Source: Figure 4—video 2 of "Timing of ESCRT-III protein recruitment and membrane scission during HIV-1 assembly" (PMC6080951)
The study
The authors image single HIV-1 virus-like particles forming at the plasma membrane of living human cells, and ask how Gag accumulation, membrane bending, ESCRT-III and VPS4 recruitment and scission relate in time.

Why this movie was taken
It is a close-up of one spot from the membrane-bending experiments. HEK293T cells were transfected with untagged HIV-1 Gag and Gag-mEGFP (4:1; GFP at the Gag carboxyl terminus) and imaged by TIRF microscopy at 37°C. Excitation alternated between polarization perpendicular (P) and parallel (S) to the glass. P+2S reports the total amount of Gag; the ratio P/S reports the average orientation of the GFP fluorophores relative to the glass, used as a readout of membrane shape. Two panels show the same area: going by the companion video, left is P+2S and right is P/S; this movie's own caption does not give the sides. Images every 30 s; printed clock from 0:00 to 25:00 min. No scale bar.

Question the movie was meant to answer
How does fluorophore orientation at a single site behave over time, compared with the amount of Gag there?

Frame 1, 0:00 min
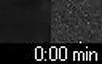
HIV-1 Gag is the protein that builds the virus particle. From other work, its myristoylated matrix domain anchors it to the inner leaflet of the plasma membrane, its capsid domain links neighbours into a curved hexameric lattice, nucleocapsid binds RNA, and p6 recruits early ESCRT factors, leading to ESCRT-III and VPS4 and to scission of the bud neck. Here, about one Gag in five carries mEGFP at its carboxyl terminus, so the fluorophores should point into the cytosol or the bud's interior. If they hold a preferred angle to the membrane, then bending a flat patch into a sphere changes their average angle to the glass and therefore P/S, whereas P+2S follows how much Gag has arrived. Comparing the two asks whether Gag curves the membrane as it accumulates or first lays down a flat lattice that bends later.

At 0:00 this membrane patch shows no detectable assembly. P+2S (presumably the left panel) is low and nearly even, consistent with sparse, diffuse Gag at the membrane and in nearby cytosol, though a nucleus of a few molecules could go unseen. P/S is grainy without a coherent spot; dividing two weak signals amplifies noise, so its bright specks are not evidence of bent membrane.

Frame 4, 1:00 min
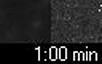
Gag has not yet built a recognisable assembly site on this membrane. At 1:00 P+2S shows a couple of very faint, blurred patches against the even background, absent at 0:00 and 0:30. They could be small Gag clusters at the membrane, or Gag complexes passing through the thin layer that TIRF illuminates. With only about one Gag in five labelled, a young cluster would carry few fluorophores and be hard to tell from fluctuation. A true nucleus should stay in place and brighten as its lattice recruits more Gag, whereas a passing complex or noise should vanish within a frame or two.

P/S gives no orientation signal at these patches. Its brightest specks turn up in different places in each frame, which supports the earlier reading that they are ratio noise: a growing bud would hold its position. Membrane shape therefore cannot be read here yet.

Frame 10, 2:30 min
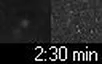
Gag has probably begun an assembly site here. In P+2S a compact spot is absent at 1:30, appears at 2:00 in the middle of the patch, and is in the same place and somewhat brighter at 2:30. Holding position while gaining Gag is what a membrane-anchored nucleus should do as its lattice captures more molecules, although two time points cannot exclude a Gag complex that lingers and leaves. The patches seen at 1:00 were elsewhere: the clearer one has spread out or gone by 1:30, and the fainter one lingers weakly to about 2:00 without brightening, so neither became this site. Another blurred patch is visible only at 1:30, which shows that Gag patches come and go here within a frame or two. A fainter blur beside the new spot at 2:30 could be equally transient.

P/S shows no coherent signal at the site: it is unremarkable at 2:00, and the small specks near it at 2:30 are slightly offset and no stronger than noise elsewhere. The young lattice probably still holds too few labelled Gag molecules for their orientation to be read, so this does not show that the membrane is flat.

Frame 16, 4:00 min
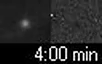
This site is now convincingly a growing Gag assembly. In P+2S the spot stays in place while brightening about two and a half times from 2:30 to 4:00, with a clear gain by 3:00, little change at 3:30 and a further gain at 4:00. That sustained rise makes the lingering complex considered earlier unlikely. Gag is probably being captured at the lattice edge from cytosol and nearby membrane faster than it leaves, and each added edge molecule offers new capsid contacts. The 3:30 pause is no larger than frame-to-frame flicker. The neighbouring blur is nearly gone by 3:00, so it was transient and only one site was nucleated here.

The labelled Gag is beginning to report an orientation. P/S at the site is slightly below its surroundings at 3:00 and 3:30, each time close to noise, and at 4:00 a faint low-ratio patch lies on the spot and is the lowest area of its size nearby. The average GFP dipole there is therefore probably tipped more toward the plane of the glass than in the surrounding diffuse Gag, but one clear frame cannot give the lattice's shape.

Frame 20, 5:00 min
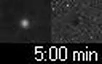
The Gag lattice is still growing, and its labelled molecules now report a repeatable orientation. P+2S at the site rises again at 4:30 and at 5:00, about a third in that minute, without the spot moving, so lattice capture of Gag still exceeds loss and shows no sign of saturating. At 4:30 a faint streak of Gag touches the spot and has gone by 5:00; it may be a passing complex, and nothing shows that it joined the lattice.

In P/S, a small area of lower ratio lies on the matching position in all three frames from 4:00 to 5:00, while bright specks elsewhere shift. A low ratio means the GFP dipoles lie, on average, more parallel to the glass than those of the surrounding Gag. What this says about shape depends on the dipole's tilt. The lipid dye DiI lies along the membrane, so in other work bending raises its P/S (PMC5789089), and a flat lattice of similarly lying GFP would read low. If GFP on Gag's tail instead tends to stand away from the membrane, a lattice that is already curving would read low relative to flat-membrane Gag. The low value alone does not separate these.

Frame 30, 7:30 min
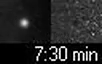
The Gag lattice is still recruiting molecules, with no detectable change in the average orientation of those it holds. P+2S at the fixed site climbs in small, uneven steps and is about 40% brighter at 7:30 than at 5:00, with no plateau, so capture still outpaces loss.

In P/S, the low-ratio area stays at the matching position in every frame and its depth below the surroundings is steady from 5:30 to 7:30, apart from frame-to-frame noise. The spot already outshines the diffuse Gag several-fold, so further Gag of the same average orientation would hardly change the reading. There is thus no sign of bending in progress, but a lattice that keeps the same mean curvature, flat or not, would look the same.

At 7:30 the membrane next to the assembly changes abruptly: diffuse Gag on one side of the spot falls by about a third within 30 seconds, and P/S there rises slightly. The ventral membrane has probably lifted from the glass on that side, carrying diffuse Gag out of the TIRF layer, although a local loss of Gag or an organelle displacing cytosol is also possible. The spot itself does not dim, so the assembly's own membrane stayed within reach.

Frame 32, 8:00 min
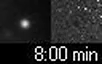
The Gag assembly did not change measurably in these 30 seconds. P+2S at the site is about as bright as at 7:30, so any Gag added is within frame-to-frame flicker. One flat step is too little to call a plateau: earlier growth also came in small, uneven gains, and the lattice could still be capturing molecules. Diffuse Gag beside the spot stays low on the side that dimmed at 7:30, so that was a lasting change of the neighbouring membrane and not a flicker.

In P/S, the low-ratio area is still present at the matching position and as deep as at 7:30, so the labelled Gag retains, on average, an orientation more parallel to the glass than its surroundings. A partly curved lattice and a still rather flat one both remain possible.

A very faint new blur away from the site in P+2S is probably passing Gag or fluctuation, unless it persists and brightens.

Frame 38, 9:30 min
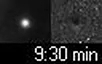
The Gag lattice is still recruiting molecules. P+2S at the fixed site gains slightly by 8:30, holds at 9:00 and is clearly brighter at 9:30, so the flat step at 8:00 was not a plateau. The faint blur seen away from the site at 8:00 is gone by 8:30, so it was passing Gag or fluctuation and no second site was nucleated.

The labelled Gag still lies, on average, more parallel to the glass than its surroundings. The low-ratio area is present in every frame and at least as deep as before, which fits new Gag joining with much the same average orientation. Part of its contrast comes from the neighbouring membrane, whose own P/S has been slightly higher since diffuse Gag dimmed there at 7:30. At 9:30 the low area is broad and sits slightly off the spot's centre with a faintly higher patch beside it; across the other frames its centre scatters around the spot with no constant offset, so I read this as noise and not bud geometry.

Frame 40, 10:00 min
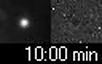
The Gag assembly neither gained nor lost a measurable amount of protein in these 30 seconds. P+2S at the site is about as bright as at 9:30, within frame-to-frame flicker, and earlier flat steps were followed by further growth, so this is not yet a plateau. The spot is displaced by much less than its own width, which could be slight drift of the membrane or the sample and does not suggest that a particle has come free.

The labelled Gag still lies, on average, more parallel to the glass than its surroundings. The low-ratio area looks more broken up than at 9:30 but its average over the spot is within noise of the earlier frames, and the higher patch beside it has largely faded, as noise would. Nothing here indicates bending, and the membrane's shape remains unresolved.

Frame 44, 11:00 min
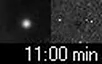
The Gag assembly has stopped gaining measurable protein for now. P+2S at the site is about a tenth dimmer at 10:30 than at 10:00 and stays there at 11:00, making this the first pause that includes a small dip. Net loss of Gag is possible, but bleaching, slight defocus or a small retreat of the membrane through the thin TIRF layer would look the same, so this could be either the start of a plateau or another pause. The spot shifts again by a fraction of its width and stays compact, consistent with slight movement of the membrane or sample and not with a released particle.

The labelled Gag still lies more parallel to the glass than its surroundings. The low-ratio area is uneven in outline but as deep at both times as in the preceding minutes, and it follows the spot's small shift, which ties it to the assembly. A pause in accumulation is therefore not accompanied by a readable change in orientation.

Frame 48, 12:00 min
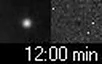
The Gag assembly is holding roughly the same amount of protein, so its accumulation has probably slowed toward a plateau. P+2S at the site brightens slightly at 11:30 and falls back by 12:00 to about its 11:00 level. That recovery argues against the dip I noted from 10:30 being the start of sustained Gag loss or of the bud leaving. Small movements of the membrane within the TIRF layer could produce such fluctuations. Gag may be running short locally, or the lattice may be closing so that fewer edge contacts remain, but the brightness cannot separate these, and slow addition offset by bleaching would also look flat.

The labelled Gag still lies, on average, more parallel to the glass than its surroundings: a low-ratio area sits at the matching position at both 11:30 and 12:00, at about its earlier depth. As accumulation slows there is no step in orientation. A flat lattice that rounded up only now should shift P/S, in a direction set by the unknown dipole tilt, so none is yet in evidence; a bud that curved while it grew would show no step.

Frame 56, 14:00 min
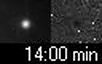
The Gag assembly has entered a plateau, with no sustained net gain from 12:00 to 14:00. P+2S at the site is brightest at 12:30, dips by 13:00 and then stays close to its 12:00 level, adding to the roughly level signal since 10:00. In other work, an assembly site's signal fluctuates about a constant level after a few minutes of growth, and photobleached sites do not exchange Gag during this phase (PMC2766258). A lattice that is nearly complete is therefore more likely than slow capture offset by loss, though the frames cannot show it. The spot wanders by only a fraction of its width, so the assembly appears still confined at the membrane.

The labelled Gag keeps its average orientation: a low-ratio area persists at the site in every frame, fainter at 13:00 but without a trend. If the dipoles stand away from the membrane, curvature alone could hold the ratio below that of surrounding flat-membrane Gag; if they lie along it, a flat lattice would. The steady low value fits either, and neither panel shows scission.

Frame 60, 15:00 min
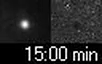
The Gag assembly remains in place and may have gained slightly. P+2S at the site is a little brighter at 14:30 and again at 15:00, though the rise is about the size of earlier fluctuations, so it does not overturn the plateau. It does argue against net Gag loss or steady bleaching, and the spot's small sideways wander fits a confined assembly.

The labelled Gag keeps its average orientation: the low-ratio area at the site is equally deep at 14:30 and 15:00. Shape and orientation have therefore not visibly changed while Gag has been nearly level.

In other work, ESCRT-III and VPS4 arrive once Gag assembly is complete and just before budding, and then return to the cytosol (PMC4023924). They are unlabelled here, and a severed particle could stay beside the cell, so a steady spot cannot show whether the neck is open.

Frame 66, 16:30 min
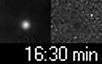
The Gag assembly is holding its plateau, with no sustained gain or loss of protein. P+2S at the site dims at 15:30, partly recovers at 16:00 and dims again at 16:30, so the slight gain I suggested at 15:00 was probably fluctuation. Gag is unlikely to leave and rejoin a lattice this quickly in such amounts. In the wider view of the same cell, the other stable puncta do not dim at 15:30 or 16:30, so focus is not the cause; measurement noise or a small local change in the height of this bud in the steeply fading TIRF light is more likely. The spot stays compact and wanders only slightly, so no particle has visibly left.

The labelled Gag keeps its average orientation. The low-ratio area is present throughout and about equally deep at 15:30, 16:00 and 16:30. A change in height should dim P and S about equally and largely spare their ratio, which fits. Neither panel shows a lasting change that could mark bending or scission.

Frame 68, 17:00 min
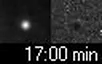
The Gag assembly is still on its plateau and has lost no protein. P+2S at the site recovers slightly by 17:00 from the dip at 16:30, with the spot compact and in nearly the same place. A rebound within 30 seconds fits noise or a small change in the bud's height better than Gag leaving and being replaced.

The labelled Gag again lies, on average, more parallel to the glass than its surroundings. The low-ratio area, diffuse at 16:30, is a compact, distinct patch at 17:00, among the lowest readings so far. Because the spot's share of the local light is the same in both frames, dilution by background cannot explain the change, and one low frame is within the noise of the ratio. A small higher patch borders it, as at 9:30, and is of the size of the specks elsewhere. The stronger contrast is therefore not evidence of new bending, and neither panel shows scission.

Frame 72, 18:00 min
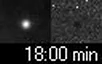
The Gag assembly is still on its plateau, with no measurable gain or loss of protein. P+2S at the site stays nearly level from 17:00 to 18:00, and the compact spot drifts by only a small fraction of its width, so the particle remains at the membrane or very close to it.

The labelled Gag keeps its earlier average orientation. The low-ratio area looks smaller at 17:30 and softer at 18:00, but averaged over the spot it is as low as at 17:00 to within noise, and it follows the spot's slight drift. The distinct patch at 17:00 was therefore not the start of a new orientation. The higher patch bordering the site has gone by 17:30, so it was not a lasting feature of the bud. A real shift in orientation should persist over several frames, and neither panel yet marks bending or scission.

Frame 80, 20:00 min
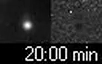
The Gag assembly is still on its plateau. P+2S at the site stays nearly level from 18:00 to 20:00, with at most a slight dimming from 19:30 that is within earlier flicker, so the lattice shows no measurable net gain or loss of protein. The spot shifts by roughly a quarter of its width by 19:30 and stays displaced at 20:00. In the wider view of the same cell, the other stable puncta shift by the same distance in the same frames, so the cell or the stage moved; the bud did not sway on its neck or come loose. The faint extension beside the spot, present by 19:30 and clearest at 20:00, is probably passing Gag unless it persists.

The labelled Gag keeps its average orientation. The low-ratio area is present in every frame at a steady depth and follows the spot's displacement, as a signal belonging to the assembly must. Neither panel marks bending or scission.

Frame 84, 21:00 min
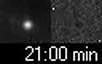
The Gag assembly stays on its plateau to 20:30 and then looks about a tenth dimmer at 21:00, while remaining compact and in nearly the same place. Such a drop in 30 seconds is too abrupt for steady bleaching, and a closely packed lattice is unlikely to shed that much Gag so quickly. In the wider view of the same cell the other stable puncta do not dim at 21:00, so a focus change is unlikely. The dip is barely larger than the usual flicker, and noise or a slight movement of this bud away from the glass would each explain it; a severed particle beginning to drift off would also dim, but earlier dips recovered, so one frame cannot mark release. The faint extension seen beside the spot at 20:00 has largely faded, so it was probably passing Gag.

The labelled Gag keeps its average orientation. A low-ratio area lies at the matching position at both 20:30 and 21:00, somewhat shallower than in the preceding minutes but well below its surroundings. Dimming without a clear change in P/S fits a height change or noise better than reshaping of the bud, but the ratio is too noisy to exclude a small shift.

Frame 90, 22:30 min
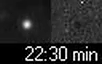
The Gag assembly is still present and on its plateau. P+2S at the site recovers by 21:30 from the dip at 21:00 and stays near that level to 22:30, with at most a slight decline within earlier flicker. That rebound argues against a severed particle drifting away and fits noise or a brief change in the bud's height, with little Gag exchanged. The spot shifts by a small fraction of its width by 22:00 and moves partly back by 22:30, as a particle confined at the membrane would.

The labelled Gag keeps its average orientation. The low-ratio area is present at the matching position at 21:30, 22:00 and 22:30, compact and deepest in the last, so its shallower readings at 20:30 and 21:00 did not begin a lasting change. If the bud is already almost spherical, swaying or rotating would barely alter its averaged dipole angle, so this steadiness cannot show whether the neck has been cut.

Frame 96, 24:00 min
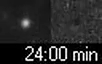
The Gag assembly is still at its site, but its signal has now fallen over several consecutive frames. P+2S dims slightly by 23:00, drops to about three quarters of its plateau by 23:30, and stays low at 24:00, so this outlasts the single-frame dip at 21:00. Closely packed Gag is unlikely to come apart within a minute, and steady bleaching would not follow such a long plateau this quickly. In the wider view of the same cell the other stable puncta also dim at 23:30 and 24:00, by about half as much, so a shared cause such as focus or illumination explains only part of the fall. Diffuse Gag around the spot does not dim, and the side that darkened at 7:30 has filled in again, so the membrane as a whole has not retreated. The remainder is probably this particle moving slightly deeper into the fading TIRF light, as it might if its neck lengthened or it was cut yet held. Its small shifts are shared in part by the other puncta, so release is not shown.

The labelled Gag shows no lasting change in average orientation. A low-ratio area persists through the dimming, distinct at 23:30 and weaker at 24:00, when it sits off the spot's centre opposite a faintly higher patch. I would not read that single-frame pairing as bending or scission.

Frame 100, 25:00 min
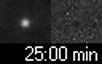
The Gag assembly ends the movie still at its site, and the dimming that began at 23:00 has stopped. P+2S stays near its 24:00 level at 24:30 and 25:00, with the spot compact and wandering by only a small fraction of its width. In the wider view of the same cell most other puncta brighten again by 24:30 while this one does not, so the lasting part of its dimming is local to this particle. A severed particle drifting away should have kept fading, so a small, lasting change in the particle's height remains the best explanation, although a cut particle held against the cell is not excluded. In other work a fall in signal after the plateau is linked to late budding structures or release (PMC2766258), but it also occurs in release-defective particles, so it does not mark scission here.

The labelled Gag keeps its average orientation. The low-ratio area is present at both times and follows the spot, and the higher patch beside it at 24:00 is gone by 25:00, so it was not bud geometry.

Over the whole movie, Gag accumulated from about 2:00 to 9:30 and then levelled off, while P/S stayed low from about 4:00. No later step in orientation is visible, which probably argues against a large flat lattice bending abruptly after Gag stops accumulating, but the noisy ratio could hide gradual bending.

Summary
HIV-1 Gag anchors to the inner plasma membrane and, from other work, links through capsid contacts into a curved lattice that forms a bud, which ESCRT-III and VPS4 help to sever. Here P+2S follows total Gag, and P/S the mean fluorophore orientation.

The patch had no detectable assembly at 0:00. A site appeared at 2:00, stayed in place and gained Gag until about 9:30, reaching half its plateau near 4:00 and 90% about 7 minutes after it appeared. This is close to the 8–9 minutes reported for HIV-1 assembly (PMC2766258), as expected if a nucleated lattice captures Gag faster than it loses it. Gag then levelled off, probably because the lattice neared completion. Brief dips, as at 21:00, recovered. From 23:00 to 23:30 the spot dropped to about three quarters of its plateau and stayed there; other puncta in the same cell shared about half of the fall but largely recovered, so the lasting part belongs to this particle, probably its height.

A low-ratio area was readable from about 4:00 and persisted at a steady depth, within noise, to the end. Beside the site, diffuse Gag fell by about a third on one side at 7:30 and refilled by about 23:00, probably a local lifting of the cell from the glass. The particle never visibly left, and scission cannot be judged because neither ESCRT proteins nor neck closure were reported.

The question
The movie answers this partly. Total Gag rises from 2:00 to about 9:30 and then plateaus (compare 0:00, 7:30, 12:00 and 18:00). At the same site P/S falls below its surroundings from about 4:00, when the site holds less than half its final Gag, and shows no later lasting step (7:30, 12:00, 18:00, 25:00). In the companion view of the same cell, 23 other puncta averaged from their first appearance behave alike: the ratio deficit, corrected for each spot's share of the light, is about the same early in growth and long after it. Orientation therefore becomes distinct while Gag is still accumulating and then stays roughly constant, which probably argues against a large flat lattice that bends abruptly after growth ends. It does not show when bending began: the first two minutes are too noisy (a possibly weaker deficit at 2:00–3:30 is not secure), gradual changes could hide in ratio noise, and without the dipole's tilt a low ratio fits either a flat lattice or a curved bud.

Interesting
1. The membrane beside the site dimmed abruptly at 7:30, with P/S there slightly raised, and refilled over about 15 minutes, yet the assembly kept growing. The dimming is clear; its cause is not. Local lifting of the cell, an organelle or loss of diffuse Gag could each do it. A membrane dye or cytosolic marker imaged with the same alternating polarization would separate them, and would show whether nearby Gag supply matters to a growing lattice.

2. The particle stayed at its site for about 15 minutes after growth ended, and the companion movie shows it still there 7 minutes later. Its largest shift (19:30–20:00) is shared by the other puncta, so it is movement of the cell or stage. Persistence is clear; its cause is not. An uncut neck, a tether such as tetherin if these cells express it, or trapping against the glass could each hold it. Labelled VPS4, a pH-sensitive Gag tag with CO2 pulses to test neck closure, and tetherin depletion would separate these.

3. Faint Gag patches appeared and vanished within a minute or so (1:00, 1:30, 2:30, 8:00), while only one site grew. Most nuclei may fail, or these may be passing complexes or noise; low confidence. Single-molecule tracking, with capsid-interface or RNA-binding mutants, could show whether lattice contacts or RNA decide which patches survive.

